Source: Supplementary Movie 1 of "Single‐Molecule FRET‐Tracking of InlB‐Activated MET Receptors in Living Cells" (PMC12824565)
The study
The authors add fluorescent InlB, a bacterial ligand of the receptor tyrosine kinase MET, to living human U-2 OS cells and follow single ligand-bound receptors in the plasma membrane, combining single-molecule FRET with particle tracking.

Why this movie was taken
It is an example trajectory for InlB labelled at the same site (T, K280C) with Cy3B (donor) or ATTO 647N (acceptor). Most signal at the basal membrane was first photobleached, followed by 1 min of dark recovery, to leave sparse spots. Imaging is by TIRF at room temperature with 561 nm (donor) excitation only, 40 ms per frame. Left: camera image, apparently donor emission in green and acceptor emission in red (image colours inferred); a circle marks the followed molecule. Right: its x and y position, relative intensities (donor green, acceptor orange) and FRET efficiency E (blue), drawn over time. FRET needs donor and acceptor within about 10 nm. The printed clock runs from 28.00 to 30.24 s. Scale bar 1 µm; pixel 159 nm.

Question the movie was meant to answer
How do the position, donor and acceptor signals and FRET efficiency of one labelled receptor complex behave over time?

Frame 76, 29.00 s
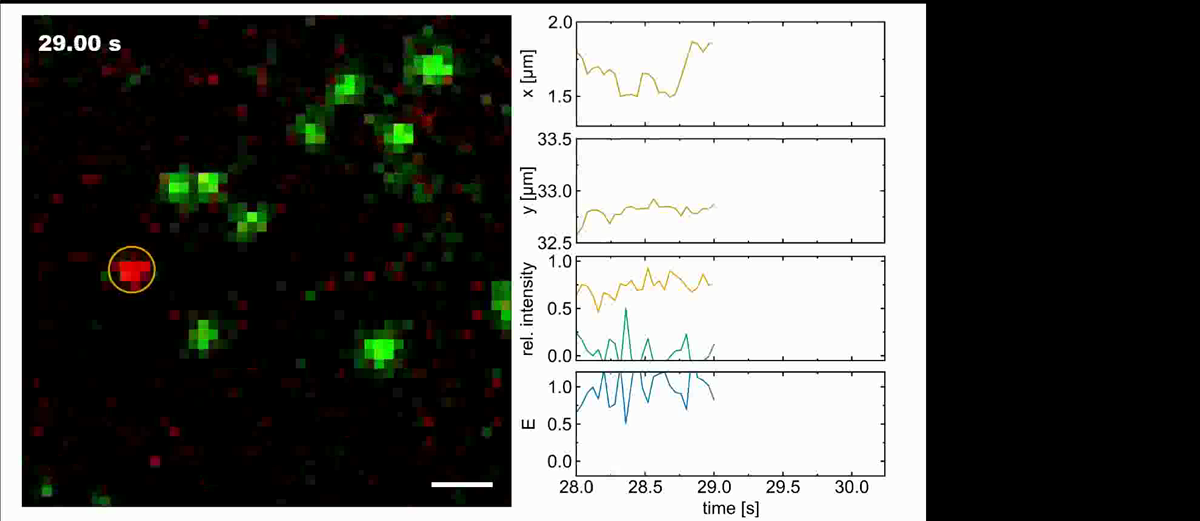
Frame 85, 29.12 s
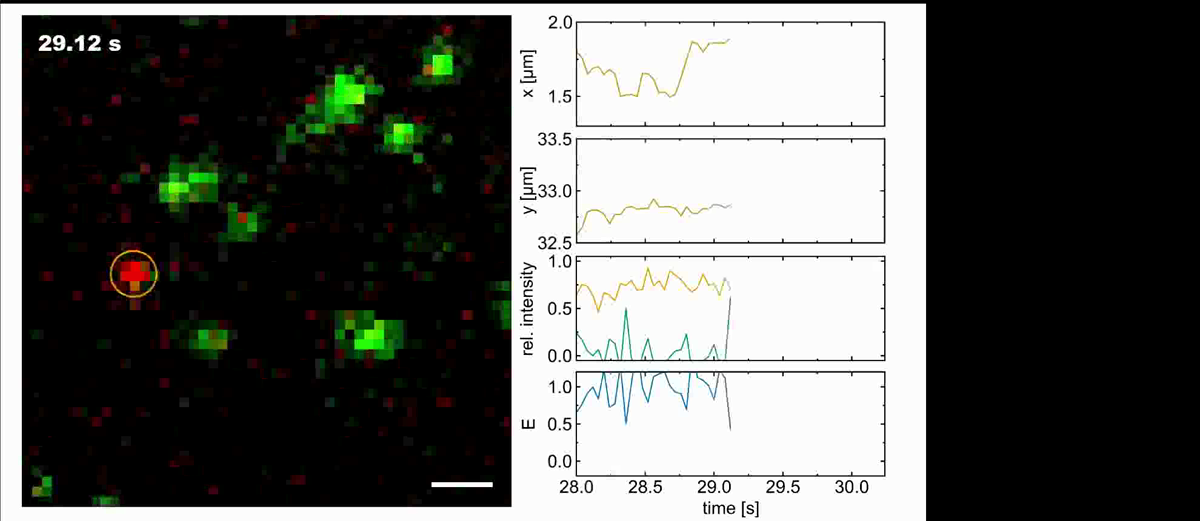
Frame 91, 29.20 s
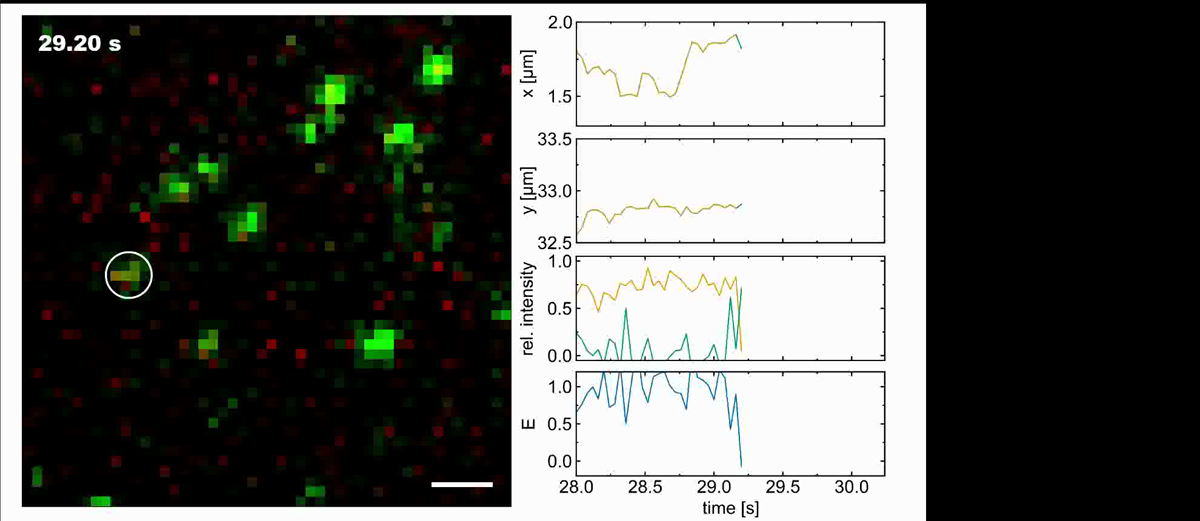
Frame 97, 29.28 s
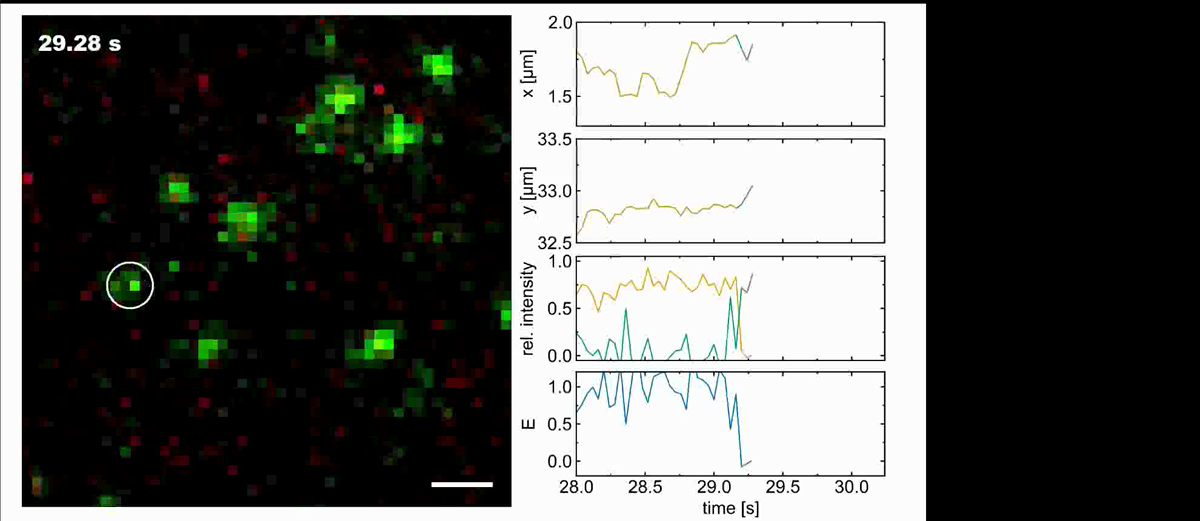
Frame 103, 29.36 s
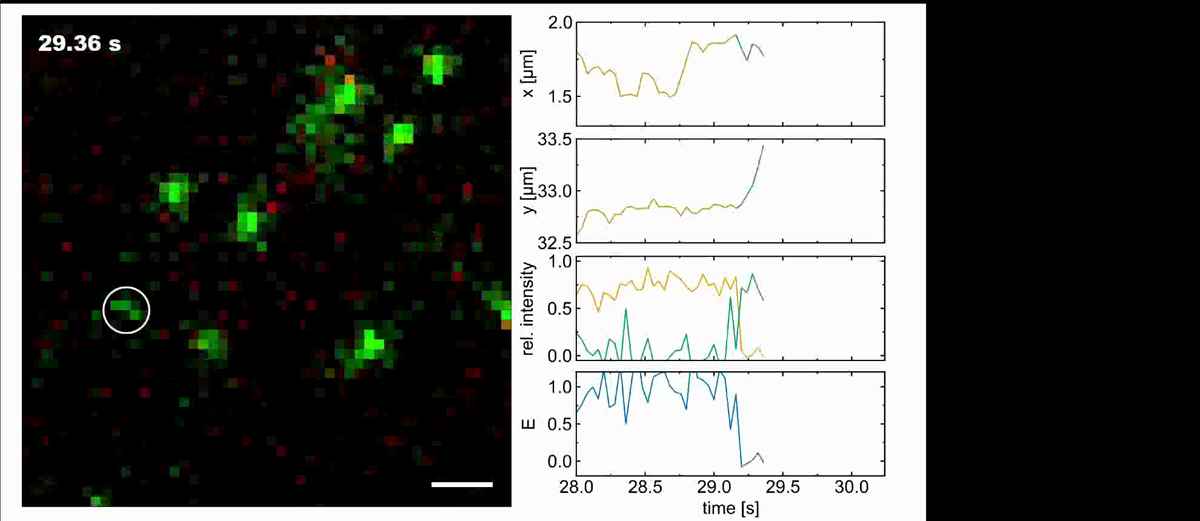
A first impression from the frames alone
Loss of FRET coincides with the end of a membrane pause and a fast run along y. Seen: the high-FRET pair sits almost still for about 0.3 s (28.84-29.16 s), loses FRET in one exposure at 29.20 s, and by 29.36 s has run about 0.6 µm along y, a range not used since early in the track. Inference: acceptor bleaching alone should not free a receptor from a pause, so the close timing makes dimer separation or joint release from a tether (actin, clathrin, co-receptor) worth testing. Against this, the fast stretch was temporary, it is one track, and a random walk can produce aligned steps.

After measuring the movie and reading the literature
Receptor moves off as its FRET signal ends
In this one track a paired MET receptor sits almost still for a third of a second, loses the signal that reports pairing, and then drifts about half a micrometre, which fits the paper's own finding that receptors move faster after the pairing signal is lost, but three other example tracks do not show that the two events are linked.

Three tests needed for the causal claim cannot be run here: direct acceptor excitation, a bleaching-only control in living cells, and alignment of many tracks. One that could be run came out against it: the other three movies together show no significant rise in movement at FRET loss (P 0.13).

What is seen, in one track: from 28.84 to 29.16 s the MET complex is almost still, with a spread of 43 nm, the tightest stretch of the track. Red then collapses and green rises within one to two exposures around 29.20 s. Over five exposures the spot moves 0.66 µm, its largest such move. The last steps are uncertain because the donor is dim, so about 0.5 µm is the safe figure. Stable neighbours stay put, and dimming them to the donor's brightness does not produce a run. The first reader's statement about the y range is wrong: it is new ground, and the receptor later comes back.

The paper already reports that FRET segments are slower and more confined than the donor-only segments after them, 0.066 against 0.109 µm²/s (Figure 3). This track fits, at 0.046 and 0.135 µm²/s, and Figure S1A draws it, run included. Free diffusion at 0.109-0.15 µm²/s would give a run this large somewhere in such a donor-only segment in roughly one track in eight to two in five, but right after the loss in only about one in a hundred to one in thirty. The distance is ordinary; the timing was noticed afterwards. In the circle track the change is not significant by permutation (p 0.43), while a two-channel fit says it is (p 0.0025).

None of three other movies repeats the order. In Movie 4 red and green leave a long pause together before FRET ends. Movie 2 is weak and Movie 3 shows nothing. Pauses and fast moves also begin and end with FRET on.

Whether the acceptor bleached or left is untested in this movie. Long FRET in fixed cells, 19 s (Figure S2B), favours separation as the usual cause, under different imaging conditions. Short pauses are known for EGFR, and immobile fractions and actin sensitivity for InlB-bound MET.

Judgement: the movement is real and is one example of the paper's own result. The tether-release reading is untested, and the timing link is not established.

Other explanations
1. Chance timing: acceptor bleaching or blinking during an unrelated switch from pause to free motion, about 27%. FOR: pauses end with FRET on (at the looser threshold 4 of 7 FRET-segment pause stretches in 3 movies, some overlapping); fast moves occur with FRET on (about 0.34 µm in x at 28.72-28.84 s here; Movie 4 at 16.4-16.6 s); the three other movies together give P 0.13, and Movie 4's brief loss at 16.64 s has no rise (rank 57 of 76). AGAINST: rank 1 change at the loss in this track.
2. Pause exit and separation truly coupled (joint release from a tether, or separation freeing the receptor), about 10%. FOR: this track; Movie 4, where red and green left the spot together for two exposures before FRET ended. All four final losses pooled give P 0.02, but that includes the track in which the effect was found; with all five losses P 0.07. AGAINST: opposite order in the two movies, absent in Movie 3; authors chose all four tracks; actin, clathrin and co-receptor are not labelled.
3. Tracking or localisation artefact as the main cause, about 8%. FOR: position switches from acceptor to donor track at the loss and donor tracks are joined within 250 nm; 291 nm step partly reversed. AGAINST: raw images, sum fit and dimmed-neighbour control keep a shift of about 0.5 µm.
4. Stage drift: excluded by stable neighbours. Swap to another donor: unlikely, none is seen at the pause site or along the path.

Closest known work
Nearest: PMC12824565 (source, opened). Same molecules and same track; slow-to-fast change from FRET to donor-only segment. Left as new: only the timing of a pause exit within about 0.1 s of FRET loss, seen in 1 track and not established.
PMC5586345 (opened by passages): InlB-bound MET is slower, more confined and more often immobile than resting MET; perturbing actin raises its D. Differs: one colour, no dimer readout.
PMC4648588 (opened by passages): EGFR switches reversibly between free, confined and immobile states lasting about 0.5-1 s, so short pauses are ordinary for a related receptor. Differs: no dimer readout.
PMC4375452 (opened by passages): two-colour EGFR dimers, off-rate about 1.1-1.2 per s, smaller jumps when dimerised. Differs: colocalisation, no pause exit tied to dissociation in the passages read.
PMC11531568 (opened by passages): earlier MET:InlB smFRET in fixed and living cells, used for structure; no mobility result in the passages read.
PMC5913388 (search opening only, not opened): D2R dimers lasting 68 ms at rest.

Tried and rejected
Stage drift: rejected (the first neighbour script failed). Dimness: rejected as sole cause. Channel switch: displacement survives the sum fit, which itself jumps onto noise in dim frames, so its p value is weak evidence. Change-point permutation gives no consistent answer: Movie 1 circle p 0.43, sum p 0.0025; Movie 2 0.0025 and 0.28; Movie 3 0.40 and 0.43; Movie 4 0.02 and 0.09. Timing against random times: four final losses P 0.02, five losses P 0.07, three other movies alone P 0.13; only the last is free of the discovery track. Directed transport: not supported, direction varies and the spot returns. Not testable here: bleaching against departure of the acceptor, tether identity, alignment of many tracks.

